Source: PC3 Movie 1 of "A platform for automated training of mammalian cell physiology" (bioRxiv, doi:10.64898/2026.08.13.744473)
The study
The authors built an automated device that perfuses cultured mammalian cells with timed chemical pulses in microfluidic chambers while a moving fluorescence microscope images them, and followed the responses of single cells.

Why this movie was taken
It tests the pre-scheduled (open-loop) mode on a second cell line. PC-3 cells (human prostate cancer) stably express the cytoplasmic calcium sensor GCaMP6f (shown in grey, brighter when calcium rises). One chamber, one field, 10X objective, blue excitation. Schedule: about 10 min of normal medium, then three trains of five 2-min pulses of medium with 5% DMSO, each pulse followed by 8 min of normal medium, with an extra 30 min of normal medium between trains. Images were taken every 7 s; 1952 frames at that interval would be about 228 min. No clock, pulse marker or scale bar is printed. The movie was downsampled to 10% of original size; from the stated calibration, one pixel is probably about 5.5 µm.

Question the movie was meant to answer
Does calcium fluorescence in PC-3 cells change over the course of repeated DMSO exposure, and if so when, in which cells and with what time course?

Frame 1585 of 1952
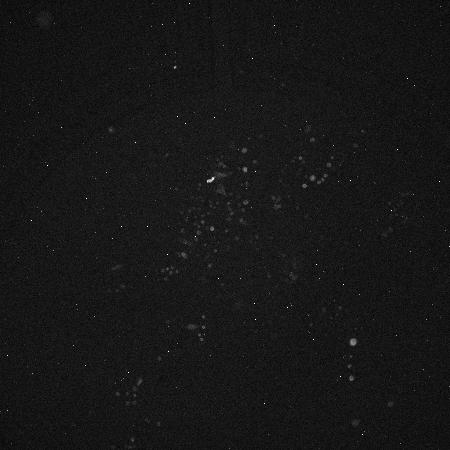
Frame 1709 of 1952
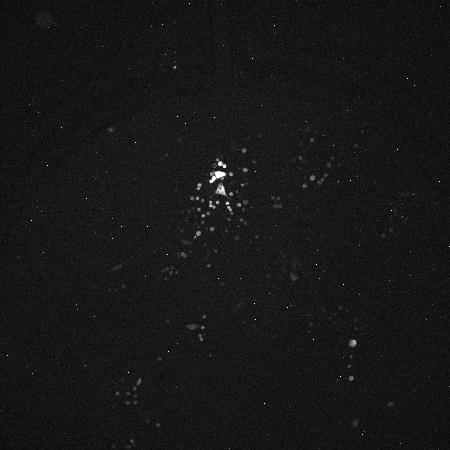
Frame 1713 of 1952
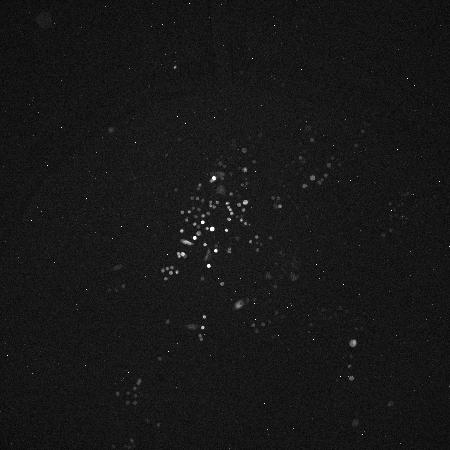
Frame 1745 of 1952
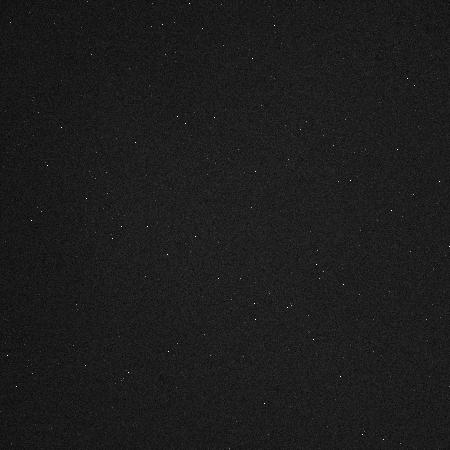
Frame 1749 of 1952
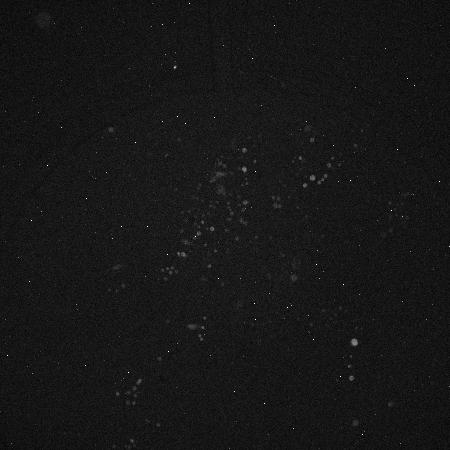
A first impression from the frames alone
One cell appears to start a calcium wave that crosses gaps and runs mainly in one direction. Seen: at 1709 the cells around one already bright cell fire far above the shared response. By 1711-1713 these cells are dim and cells lower down fire instead, and by 1718-1724 only groups below the cluster still respond. The upper side group and the large round cell hardly join in. Known: ATP released by stressed or leaking cells can drive P2Y/IP3 calcium waves. Inference: a flow-carried messenger explains the gap crossing and the downward bias better than gap junctions. The background describes only scheduled DMSO pulses, so a cell-triggered wave is a second signalling layer it does not mention.

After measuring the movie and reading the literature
A failing cancer cell alarms its downstream neighbours
In the one prostate cancer chamber filmed, a calcium burst spread from a single very bright cell, which faded at the same moment, to groups of neighbours across empty gaps, mostly in the direction the medium appears to flow; what carried the signal was not tested.

The cause of this event cannot be tested on the movie: there is no blocker, dead-cell dye or change of flow, and there is one PC-3 chamber. What can be tested is whether a wave exists, where it starts and which way it goes.

It exists. Shortly after the third DMSO pulse of the last train, cells around one very bright cell flare at frame 1709; one decoded step later (about 27 s) they are mostly dim and cells further down flare; at 1717 only the lowest groups remain lit. Onset rises with distance from the bright cell (rho 0.81, 74 peaks), which ranks first among 74 candidate centres. Sixty peaks rise strongly, about ten times their preceding DMSO response, a ratio inflated by selecting large responders.

It is directional, mainly at a distance. Beyond 50 px, 34 of 60 visible peaks below the source respond, against 1 of 50 in the other directions. Nearer the source the spread is partly all-round: 21 of 21 below, but also 7 of 14 to the right.

The source brightened clearly at pulses 10 and 11. Further rises at pulses 12 and 13 depend on the measuring box and are not claimed. During the wave its signal fell over about two minutes to a faint remnant. Rupture is a reasonable inference, but calcium recovery is not excluded: that spot answered DMSO weakly both before and after.

DMSO gives a partial flow test. Upper cells respond before lower ones (rho 0.80; 0.56 and 0.59 in separate pulse sets), so the wave and the medium appear to travel the same way. The match is imperfect: fitted DMSO speed is about 39 um/s with a wide range, the wave about 19, one set's gradient just touches zero, and the paper's tracer filled along the walls first. A released soluble messenger carried by flow plus diffusion fits best. ATP is a candidate by analogy only: injured PC3 monolayers make calcium waves, shown ATP-dependent in companion A549 tests, and single fragile A549 cells burst and release ATP under osmotic shock.

A smaller flare lit another group at frame 1629, source unknown. None of three C2C12 movies showed a comparable event.

The source paper plots both spikes in Fig. 8C and suggests damage or rupture. I found no report there of spread, origin or direction. What remains new is modest: one flow-aligned wave from one failing cell in a perfused assay, and a caution that such an event can dominate a population trace. The original 7 s frames, apyrase, a dead-cell dye and reversed flow would decide it.

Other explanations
1. Gap-junction wave. For: nearest peaks fire first, several near peaks in all directions. Against: crosses cell-free gaps; 1 of 34 peaks to the right beyond 50 px. Not tested with a blocker. 0.06 as main route.
2. Diffusion or regenerative ATP relay without flow. For: ~19 um/s resembles known proximal speeds (22.6 um/s; PMC5640625); near-source spread is partly all-round; cells lie mostly below the source. Against: reach far beyond ~200 um, and visible side cells stay silent. 0.2.
3. DMSO or medium front, or shear at the switch, acting directly. For: starts ~80 s after the pulse peak, near medium return; a second flare follows another pulse. Against: side and upstream cells see the same medium; 14 of 15 pulses give no central wave. 0.06. As trigger of the cell's failure it remains plausible and untested.
4. Source did not lyse; calcium just recovered. For: a remnant persists at 16-22 grey levels, and its weak pulse response is little changed. Against: signal lost over ~2 min exactly with the wave. 0.4.
5. Imaging artefact. Blank or odd frames exist (125, 1093, 1745), but 1709-1717 keep position and background. Under 0.01.

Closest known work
NEAREST, PMC2857883 (opened, passages): scraping PC3 and A549 monolayers gives calcium waves; in A549, apyrase abolishes the response to injury medium and shortens the wave. Same: PC3, injury-type source, wave. Differs: deliberate scrape, monolayer, no flow bias. Left as new: a wave from one spontaneously failing cell in sparse, perfused PC-3, aligned with apparent flow.
PMC8307140 (opened, passages): single fragile A549 cells lyse under hypotonic shock and release ATP in bursts. Differs: ATP luminescence, no neighbour calcium wave in passages read.
PMC5640625 (opened, passages): astrocyte waves cross cell-free areas by extracellular ATP, ~9-23 um/s, ~200 um radius.
PMC7029045 (opened, passages): laser membrane disruption of one keratocyte triggers a neighbour wave; apyrase reduces it in human cells, not mouse.
PMC5874059 (abstract only): flow advects cAMP and steers waves in Dictyostelium.
PMC9586480 (abstract only): bulk flow of amino acids drives plant calcium waves.

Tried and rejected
Stepwise calcium climb over pulses 10-13: withdrawn; only pulses 10 and 11 hold in both boxes. Death from lack of later DMSO response: weak, because that spot responded little before too. Intermediate 7 s frames: not recoverable. Source of the 1629 flare: no bright cell vanishes in that group; the nearby large round cell reads stable but may be saturated. Later change of DMSO response in wave cells: none clear (4.9 and 3.0 against 3.8 and 2.7). C2C12 clusters at 104 and 525 look like pulse responses. The clustering test skips the first and last 11 decoded frames, so the start-up response at frame 9-13 (29 bright spots) was not tested for propagation. A check returned nothing and was rerun.

